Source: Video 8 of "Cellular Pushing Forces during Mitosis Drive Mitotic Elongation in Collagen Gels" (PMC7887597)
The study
The authors film single human MDA-MB-231 breast cancer cells dividing inside 3D type I collagen gels and use lasers, drugs and simulations to study how a dividing cell interacts mechanically with the surrounding matrix.

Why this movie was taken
It belongs to the laser ablation experiments and is the control for cutting the spindle. In a cell entering anaphase, the laser (800 nm, multiphoton) is aimed at part of the cell body where spindles are not positioned, along an axis parallel to the interpolar spindle. Green is GFP-alpha-tubulin (microtubules), red/orange is RFP-histone (chromosomes), and yellow is fluorescent microbeads, about 1.5 µm, embedded in the gel (3 mg/mL collagen) to reveal matrix movement. Cells were synchronised at prometaphase, encapsulated and released. Single panel, labelled "Before ablation" then "After ablation"; according to the caption a white line marks the ablated region. Scale bar 10 µm. Frame interval is not stated. Identification rests on file name and order; the similar spindle-cutting movie (Video 7) cannot be fully excluded from the frames.

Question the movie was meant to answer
What, if anything, happens to the cell, its spindle and the surrounding beads after laser exposure of a region of the cell body away from the spindle?

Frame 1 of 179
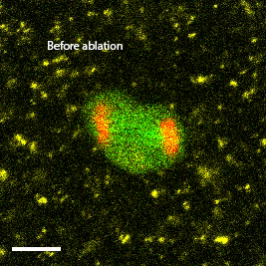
This MDA-MB-231 cell is well into anaphase inside a collagen gel, with its two chromosome sets already far apart. RFP-histone marks two compact, roughly parallel sister plates, about 14 µm apart and close to opposite ends of a cell roughly 20 µm long. GFP-alpha-tubulin fills the cytoplasm but is strongest between the plates, especially next to one of them, as expected if the interpolar spindle lies there; individual bundles are not resolved over the soluble tubulin.

In anaphase generally, kinetochore fibres shorten to draw chromatids poleward, while antiparallel interpolar microtubules slide apart through motors such as kinesin-5 and elongate the spindle. The central spindle and RhoA then direct an actomyosin ring to constrict the equator. A shallow dip on one flank between the plates may be early, one-sided furrowing, though a single frame cannot show ingression.

In a gel, elongation could load the surrounding fibres, and the embedded beads would report that as displacement. They are scattered around the cell, and this frame gives their starting positions. The laser will expose cytoplasm beside the spindle, testing whether light, heat or cortical damage alone alters division or relaxes the matrix. If the spindle bears the load, sparing it should leave elongation and bead positions largely undisturbed.

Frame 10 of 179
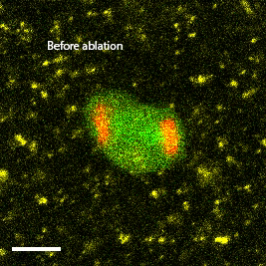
The cell holds its late-anaphase arrangement just before laser exposure, with no measurable spindle elongation over this interval. The two RFP-histone plates keep their roughly 14 µm separation and their orientation, and GFP-alpha-tubulin remains enriched between them, most strongly beside the same plate. The nearby beads also stay in place, so the cell is not visibly pushing or pulling the gel at this scale. That does not rule out steady tension or compression, because static beads report a lack of movement rather than a lack of force.

The dip on one flank has not deepened and now looks slightly flatter, so the frames do not support the active one-sided furrowing I suggested earlier; minor cortical reshaping or a small focus shift could explain it. The early frames appear to be repeats of one image, so this is effectively a comparison of two moments, probably too close together to reveal slow anaphase B movement. It does provide a stable baseline for judging the response to the laser.

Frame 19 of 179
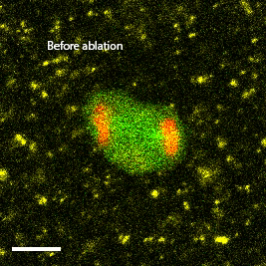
The cell is still holding its late-anaphase state before the laser, with no resolvable spindle elongation or furrowing. The two RFP-histone plates remain about 14 µm apart with the same tilt, and the cell outline and nearby beads have not shifted beyond noise. GFP-alpha-tubulin looks slightly more even between the plates, with a smaller bright patch beside the one that was most enriched. That could be microtubule turnover, but it is within what noise or a slight focus change would give.

This is only the third distinct image, since the recording again repeats one image before updating. The steady plate spacing fits either a pause or slow anaphase B, in which the interpolar microtubules slide too little between images to measure; the unstated interval prevents choosing. The flank dip has not deepened, so there is still no sign of equatorial constriction. The pre-laser baseline now has three consistent time points, making an abrupt later change easier to recognise.

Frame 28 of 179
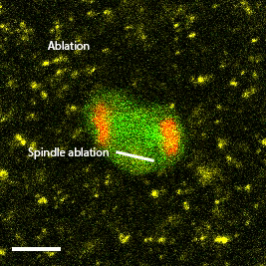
The cell now reaches the laser step, and its division machinery shows no visible recoil. The marked cut, about 8 µm long, runs nearly parallel to the spindle axis but about 5 µm to one side, just beyond the ends of the RFP-histone plates and a few µm inside the cortex. Although the movie labels it "Spindle ablation", this position fits the off-spindle control: it should spare most interpolar microtubules, though astral or peripheral ones could be hit.

The plates remain about 14 µm apart, and nearby beads hold their positions, so neither spindle collapse nor matrix relaxation is evident. GFP-alpha-tubulin stands out slightly more between the plates against dimmer flanks, which probably reflects a small focus change, since some beads dim without moving. This image may have been taken before or during exposure, so it locates the insult but does not yet test the response.

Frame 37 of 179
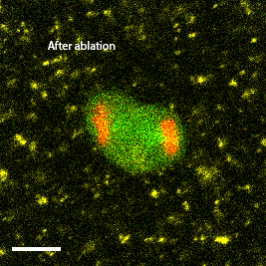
The cell comes through the off-spindle laser exposure without visible mechanical recoil. In this first post-laser image, the two RFP-histone plates keep their roughly 14 µm spacing and tilt, so whatever holds them apart still does. The cortex beside the target neither bulges nor retracts, and the nearby beads stay put, giving no sign that the gel relaxed or was pulled inward.

GFP-alpha-tubulin fills the exposed cytoplasm with no dark stripe. Soluble tubulin diffuses within seconds, so it would probably refill a bleached zone before this image; the same result would follow if the laser did little damage, and the frames cannot tell these apart. The tubulin signal is more even toward the flanks, probably from a focus or noise difference.

The dip on the flank opposite the laser is outlined more clearly, which could be early furrowing, but the change is too small to call ingression. An immediate response appears absent; a delayed one remains possible.

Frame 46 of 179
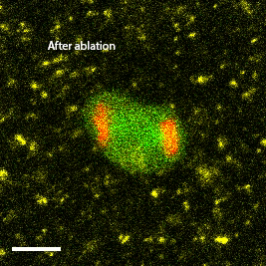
The cell still shows no delayed mechanical response in this second distinct post-laser image. The two RFP-histone plates remain about 14 µm apart with the same tilt, so the structures holding them apart have not given way. GFP-alpha-tubulin still extends between them and remains enriched beside the same plate, consistent with an intact central spindle, although its bundles are unresolved. The surrounding beads hold their positions, with only small changes in brightness, giving no sign that the gel is recoiling.

The dip on the flank opposite the laser looks shallower again, so the clearer outline in the last note was probably a focus or noise fluctuation rather than early furrowing.

A diffuse patch of mixed signal lies in the cytoplasm under the marked laser line. It was already faintly present before exposure and is so far no brighter than it was then, so it cannot yet be called a laser effect; an out-of-focus bead or an autofluorescent organelle cluster would look the same.

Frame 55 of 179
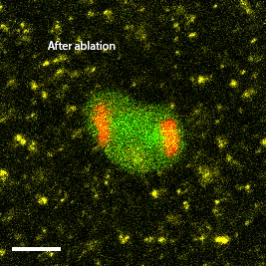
The cell still keeps its late-anaphase spindle in place in this third distinct post-laser image. The two RFP-histone plates remain about 14 µm apart with the same tilt, so nothing holding them apart has given way. The GFP-alpha-tubulin patch just inside one plate looks a little more compact, possibly from microtubules bundling on the midzone side of the chromosomes, but the change is close to image noise.

The flank opposite the laser dips more distinctly between the plates, while the exposed flank stays rounded. That could be the start of one-sided furrowing, in which cortical actomyosin contracts first on one side. However, this dip has sharpened and faded before, so it needs to deepen in later images to count as ingression.

Nearby beads hold their positions, so the gel shows neither recoil nor inward pull. The mixed-signal patch under the laser line is slightly brighter than in any image before exposure. The step is small, so it could be chance, but a delayed local effect of the laser is now possible.

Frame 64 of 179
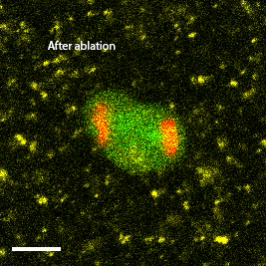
The cell still holds its late-anaphase spindle in this fourth distinct post-laser image, with no delayed loss of spacing. The two RFP-histone plates remain about 14 µm apart at the same tilt, and nearby beads have not moved beyond noise, so neither the spindle nor the gel shows measurable recoil.

The GFP-alpha-tubulin patch beside one plate is more diffuse again, so the compact look I tentatively linked to bundling was probably noise or a focus difference. The dip on the flank opposite the laser is also smoother and no deeper, which weakens the case for one-sided furrowing: a contracting actomyosin ring would be expected to ingress progressively. The cell therefore appears neither to elongate nor to constrict over the images so far. With the interval unknown, that could mean a true pause or simply too little elapsed time.

The mixed-signal patch under the laser line keeps the slight brightening it gained in the last image, which makes chance less likely. The cortex beside it neither blebs nor collapses.

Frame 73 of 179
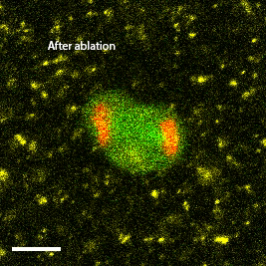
The cell still neither elongates nor constricts in this fifth distinct post-laser image, and its spindle shows no delayed failure. The two RFP-histone plates remain about 14 µm apart with the same tilt, GFP-alpha-tubulin still fills the region between them, and the dip on the flank opposite the laser has not deepened. The beads beside the cell stay in place, so the gel shows neither inward relaxation nor further outward displacement.

This steadiness supports the view that exposing peripheral cytoplasm does not release a large mechanical load. It says less about whether the laser spared the motors that drive elongation, because plate separation was already flat before exposure and there is no ongoing movement to compare.

The mixed-signal patch under the laser line has brightened again and now stands out from the cytoplasm nearly twice as strongly as before exposure. A slow local change is therefore under way there, either a product of laser damage or an object drifting into focus, while the cortex beside it stays intact.

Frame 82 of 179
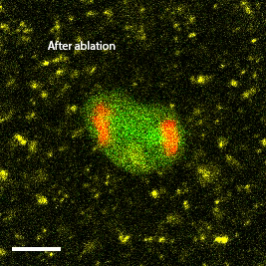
The cell remains in the same late-anaphase state in this sixth distinct post-laser image, with no sign of delayed spindle failure or matrix recoil. The RFP-histone plates stay about 14 µm apart at the same tilt, and the nearby beads hold their positions. The flank opposite the laser slopes smoothly between the plates, so there is still no progressive furrow ingression.

GFP-alpha-tubulin stands out more clearly between the plates, especially beside the plate where it has been enriched throughout. Because this contrast has risen and fallen before, both before and after the laser, it is better read as noise or a focus difference than as new microtubule assembly. Its return to the same place does suggest a persistent microtubule-rich region there, probably part of the spindle.

The mixed-signal patch under the laser line keeps strengthening and has begun to extend inward, toward the spindle, without distorting the adjacent cortex. Its steady rise does not resemble the coming and going of the other contrasts, so noise alone is unlikely to explain it.

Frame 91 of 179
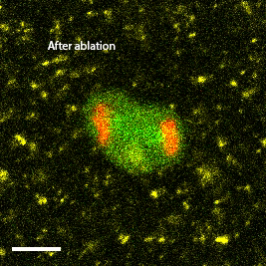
The cell still holds its late-anaphase spindle in this seventh distinct post-laser image, neither elongating nor losing plate spacing. The two RFP-histone plates remain about 14 µm apart at the same tilt, and nearby beads have not moved beyond noise, so the gel shows no recoil or new deformation.

GFP-alpha-tubulin is a little less concentrated beside the plate where it has been enriched throughout, and slightly brighter along the inner face of the other plate. Microtubule-rich regions near both chromosome sets would fit a roughly symmetric spindle, but the difference is close to the noise seen between earlier images, so it does not show redistribution.

The flank opposite the laser keeps its smooth slope without deeper ingression. The mixed-signal patch under the laser line is now a distinct, rounded area, about twice as prominent as before exposure. The adjacent cortex neither blebs nor retracts, so whatever is building up there has not visibly weakened the cell's edge.

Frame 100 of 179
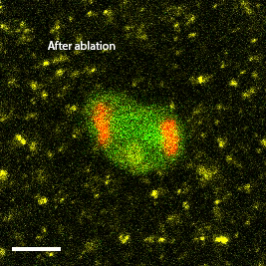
The cell remains in late anaphase in this eighth distinct post-laser image, with its spindle neither elongating nor giving way. The two RFP-histone plates stay about 14 µm apart at the same tilt, and the nearby beads keep their positions, so the structures separating the chromosomes and the surrounding gel still show no measurable recoil.

GFP-alpha-tubulin has lost the slight brightening along the inner face of the second plate, while the enrichment beside the first plate remains. The brightening I noted last time was therefore probably noise, and it no longer supports a visibly symmetric distribution of microtubules. The persistent patch still fits a microtubule-rich part of the spindle.

The flank opposite the laser dips gently between the plates but is not clearly deeper, so contractile-ring ingression remains unsupported. The mixed-signal patch under the laser line continues to brighten in both detection channels, though the cortex beside it shows no blebbing or retraction.

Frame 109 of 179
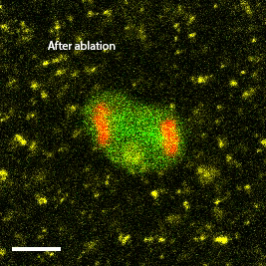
The cell stays in late anaphase in this ninth distinct post-laser image, with no measurable elongation, collapse or constriction. The RFP-histone plates remain about 14 µm apart at the same tilt, with their spacing constant to about 0.1 µm over the images so far. Anaphase B sliding slower than that cannot be excluded, because the elapsed time is unknown, but a sudden loss of spindle support can. The nearby beads also hold their positions, so the gel shows no delayed relaxation.

GFP-alpha-tubulin stays enriched beside the same plate, and the flank opposite the laser runs more evenly between the plates, again without the steady deepening expected of a contracting ring. Tubulin signal across the cell has slipped by roughly a tenth since the start, most simply by photobleaching.

The mixed-signal patch under the laser line goes the other way: it has brightened again, to about three times its prominence before exposure. A change confined to this spot fits a local laser effect or a single object entering the focal plane better than a shift of the whole cell.

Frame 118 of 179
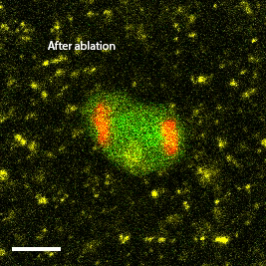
The cell still holds its late-anaphase spindle in this tenth distinct post-laser image, with neither elongation nor collapse. The RFP-histone plates remain about 14 µm apart at the same tilt, and the nearby beads stay in place, so the gel shows no delayed recoil.

GFP-alpha-tubulin stands out more between the plates, while the cytoplasm around the first plate's outer end looks dimmer. That pattern could reflect microtubules concentrating in the central spindle as soluble tubulin thins at the periphery. However, similar contrast has come and gone in earlier images, so a small focus difference is at least as likely.

The flank opposite the laser again dips more clearly between the plates, but no deeper than in earlier fluctuations, so it is not yet ingression. The exposed flank remains rounded, without a discrete bleb. The mixed-signal patch there is brighter and broader again, reaching further toward the spindle, so a progressive local change at the exposed site is now hard to dismiss, whatever its cause.

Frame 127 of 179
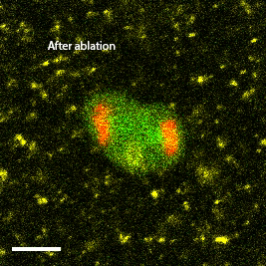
The cell remains in late anaphase in this eleventh distinct post-laser image, with no spindle collapse, elongation or matrix recoil. The RFP-histone plates keep their roughly 14 µm spacing and tilt, and the nearby beads brighten or dim without shifting.

GFP-alpha-tubulin is again more even between the plates, and the cytoplasm around the first plate's outer end is no longer dimmer. The apparent concentration in the central spindle last time was therefore probably focus or noise, although the enrichment beside the same plate persists.

The flank opposite the laser still dips between the plates, perhaps slightly more sharply. This is the second image in a row with a clear dip, which would suit the start of one-sided furrowing, but it remains within the earlier fluctuations. The exposed flank is unchanged, so there is no swelling beside the laser site. The mixed-signal patch is slightly weaker than in the last image but still about three times as prominent as before exposure.

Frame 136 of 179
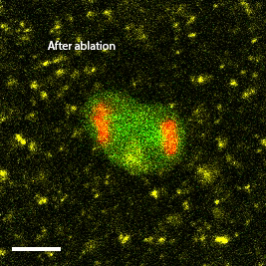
The cell remains in late anaphase in this twelfth distinct post-laser image, with no measurable elongation, spindle failure or matrix recoil. The two RFP-histone plates stay about 14 µm apart at the same tilt, and the nearby beads keep their positions despite small changes in brightness.

The flank opposite the laser now slopes more smoothly between the plates, so the slightly sharper dip in the last note did not develop into ingression and was probably another fluctuation. GFP-alpha-tubulin still fills the space between the plates, with its usual enrichment beside the same plate looking a little less compact, which is within the variation seen before and does not indicate microtubule loss.

The mixed-signal patch under the laser line is at its brightest so far, about four times as prominent as before exposure, and its outline has become less round, with the strongest part on the cortical side. The cortex itself neither blebs nor retracts, so this local change remains without a visible mechanical consequence.

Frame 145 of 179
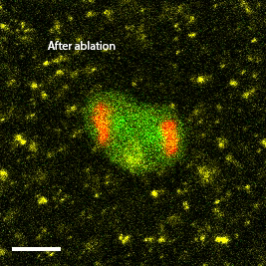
The cell is still in late anaphase in this thirteenth distinct post-laser image, neither elongating nor losing spindle support. The RFP-histone plates remain about 14 µm apart at the same tilt, and the nearby beads flicker in brightness without shifting, so neither the spindle nor the gel shows a delayed recoil.

GFP-alpha-tubulin again looks slightly brighter along the inner face of the second plate, while the usual enrichment beside the first is more diffuse. I dismissed a similar brightening earlier as noise. Its return to the same place gives weak support to microtubule-rich regions facing both chromosome sets, as in a symmetric spindle, but it is still too small to show assembly or redistribution.

The flank opposite the laser keeps a gentle slope with no ingression. The mixed-signal patch on the exposed side stays bright, at more than three times its prominence before exposure but no stronger than in the last few images, so its growth may be levelling off. The cortex beside it remains smooth.

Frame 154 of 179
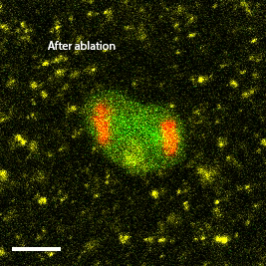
The cell remains in late anaphase in this fourteenth distinct post-laser image, with no elongation, spindle failure or constriction. The RFP-histone plates stay about 14 µm apart at the same tilt, and the nearby beads change slightly in brightness without shifting, so the structures separating the chromosomes and the surrounding gel still show no delayed recoil.

GFP-alpha-tubulin is again concentrated against the inner face of one plate, while the brighter area facing the other has faded. The weak support I drew last time for microtubule-rich regions facing both chromosome sets therefore does not hold up; only the one-sided enrichment recurs consistently, and it could partly reflect a spindle tilted through the focal plane.

The flank opposite the laser still slopes smoothly without ingression. The mixed-signal patch on the exposed side holds its raised brightness on the laser line, and the adjacent cortex neither blebs nor retracts.

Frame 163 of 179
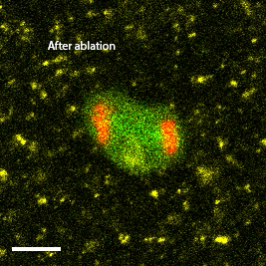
The cell remains in late anaphase in this fifteenth distinct post-laser image, with no measurable elongation, spindle failure or matrix recoil. The RFP-histone plates stay about 14 µm apart. The one farther from the tubulin-rich patch looks slightly narrower and more slanted toward its lower end, but its centre has not moved measurably, so noise or focus explains this better than chromosome movement. Nearby beads also keep their positions.

GFP-alpha-tubulin still fills the space between the plates and remains enriched against the same plate, consistent with a persisting spindle region. The flank opposite the laser looks a little more concave as its edge dims. A contractile ring could begin this way, but the change is no larger than dips that have already come and gone, so ingression remains unsupported. The exposed flank stays smooth and rounded. The mixed-signal patch there is unchanged over the last few images and still far stronger than before exposure, so the local change has reached a plateau without altering the cortex.

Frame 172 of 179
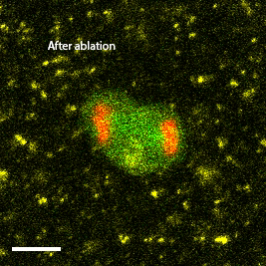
The cell is still in late anaphase in this sixteenth distinct post-laser image, with no elongation, spindle failure or matrix recoil. The RFP-histone plates stay about 14 µm apart, GFP-alpha-tubulin remains enriched against the same plate, and the nearby beads hold their positions.

The flank opposite the laser looks notched between the plates, but the dip is no deeper than in several earlier images, including those before exposure. The exposed flank has no matching indentation, so there is no evidence that equatorial actomyosin is constricting the cell.

The mixed-signal patch stays bright on the laser line and now looks lobed, while the adjacent cortex is smooth. Across the post-laser images so far, the exposed cytoplasm has changed slowly and locally, yet no visible load has been released from cell or gel. That fits the spindle being the relevant load-bearing structure, but cannot show it without the spindle-cutting comparison. If the patch is a laser product, the exposure did act on the cell; an object drifting into focus cannot be excluded.

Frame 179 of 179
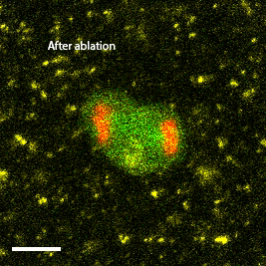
The cell ends the movie in late anaphase, and this last stretch repeats the sixteenth post-laser image, so it adds no new time point. The dip on the flank opposite the laser never deepened beyond its range before exposure, so the movie ends without evidence of furrowing.

Over the whole recording, the RFP-histone plates stayed about 14 µm apart, constant to about 0.1 µm, GFP-alpha-tubulin stayed enriched against the same plate, and the nearby beads held their positions. Exposure of cytoplasm beside the spindle was thus followed by no visible spindle collapse, cortical blebbing or gel recoil, as expected if the exposed region carried little of the load between cell and matrix.

The cytoplasm under the laser line did change. The mixed-signal patch there, faint before exposure, brightened slowly over the first ten or so post-laser images and then held at three to four times its original prominence, while tubulin signal elsewhere faded slightly. That suggests a local laser effect but does not prove one.

The cell also never visibly elongated or completed a furrow, before or after exposure. The movie probably covers too short a time for either, so it cannot show that division later finished normally.

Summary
An MDA-MB-231 cell in late anaphase holds its separated chromosomes apart inside a collagen gel. In anaphase generally, sliding interpolar microtubules lengthen the spindle, and an actomyosin ring then constricts the equator; an elongating cell can load the surrounding fibres. Here the RFP-histone plates are already about 14 µm apart at frame 1, in a cell roughly 20 µm long, with GFP-alpha-tubulin filling the region between them. Before exposure (frames 1 to 19), the plates, cell outline and beads are steady. At about frame 28, the marked laser line lies roughly 5 µm to one side of the spindle axis. From frame 37 to 179, sixteen distinct images, the cell keeps its plate spacing to about 0.1 µm, its cortex neither blebs nor collapses, and nearby beads stay in place. A shallow dip on the flank opposite the laser fluctuates without deepening. One thing does change: a mixed-signal patch under the laser line, faint before exposure, brightens from about frame 55 and plateaus after about frames 118 to 136 at three to four times its earlier prominence. Tubulin signal elsewhere fades by roughly 15%, probably by photobleaching. Real elapsed time is unknown.

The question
The movie answers most of this for one cell. Exposing cytoplasm away from the spindle is followed by no visible recoil of the spindle, cell or gel: frames 1 to 19 give the baseline, frame 28 locates the laser, and frames 37 to 179 show unchanged plate spacing and bead positions. In the paper's Movie 7, where the line crosses the midzone of another cell, the plates come about 2 µm closer together (14 to 12 µm) and the beads marked by its authors move inward by about 0.3 to 0.8 µm. The contrast supports the spindle, not the exposed cytoplasm, as the part whose cutting releases load. It also supports identifying this movie as the control, despite the on-screen label "Spindle ablation" at frame 28. Two limits remain: this cell was not measurably elongating beforehand, so it may have carried less load, and the two doses cannot be compared from the images. The patch suggests the laser acted locally, but does not prove it. Later division is not tested.

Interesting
1. The cytoplasm under the laser line slowly gains signal in both detection channels (frames 55 to 136), and the patch extends toward the spindle, while nearby cytoplasm does not. A laser-induced product or organelle damage is plausible: in other cells, femtosecond irradiation of the cytosol produced reactive oxygen species and fragmented mitochondria (PMC4316155). An organelle cluster or bead drifting into focus is the main alternative. The rise is fairly certain, its cause is not. Z-stacks, spectral imaging, unlabelled cells and mock exposure would separate these.

2. The spindle axis lies closer to the dipped flank (about 5.5 µm) than to the exposed flank (about 8.8 µm). In human cells, recruiting the RhoA activator ECT2 to one side of the equator can give a one-sided furrow (PMC5177604), so an off-centre spindle might signal first to the nearer cortex. The off-centre position is fairly certain in this plane, furrowing is not: the dip is present at frame 1 and does not deepen. Z-stacks with a myosin II or active RhoA reporter, followed to cytokinesis, would test it.

3. GFP-alpha-tubulin is enriched beside one plate throughout, and the enrichment fades about in step with the rest of the cell. This could mean unequal microtubule density between half-spindles, or a tilted spindle. The enrichment is moderately certain, its cause is not. Volumetric imaging with centrosome and PRC1 markers would distinguish them.

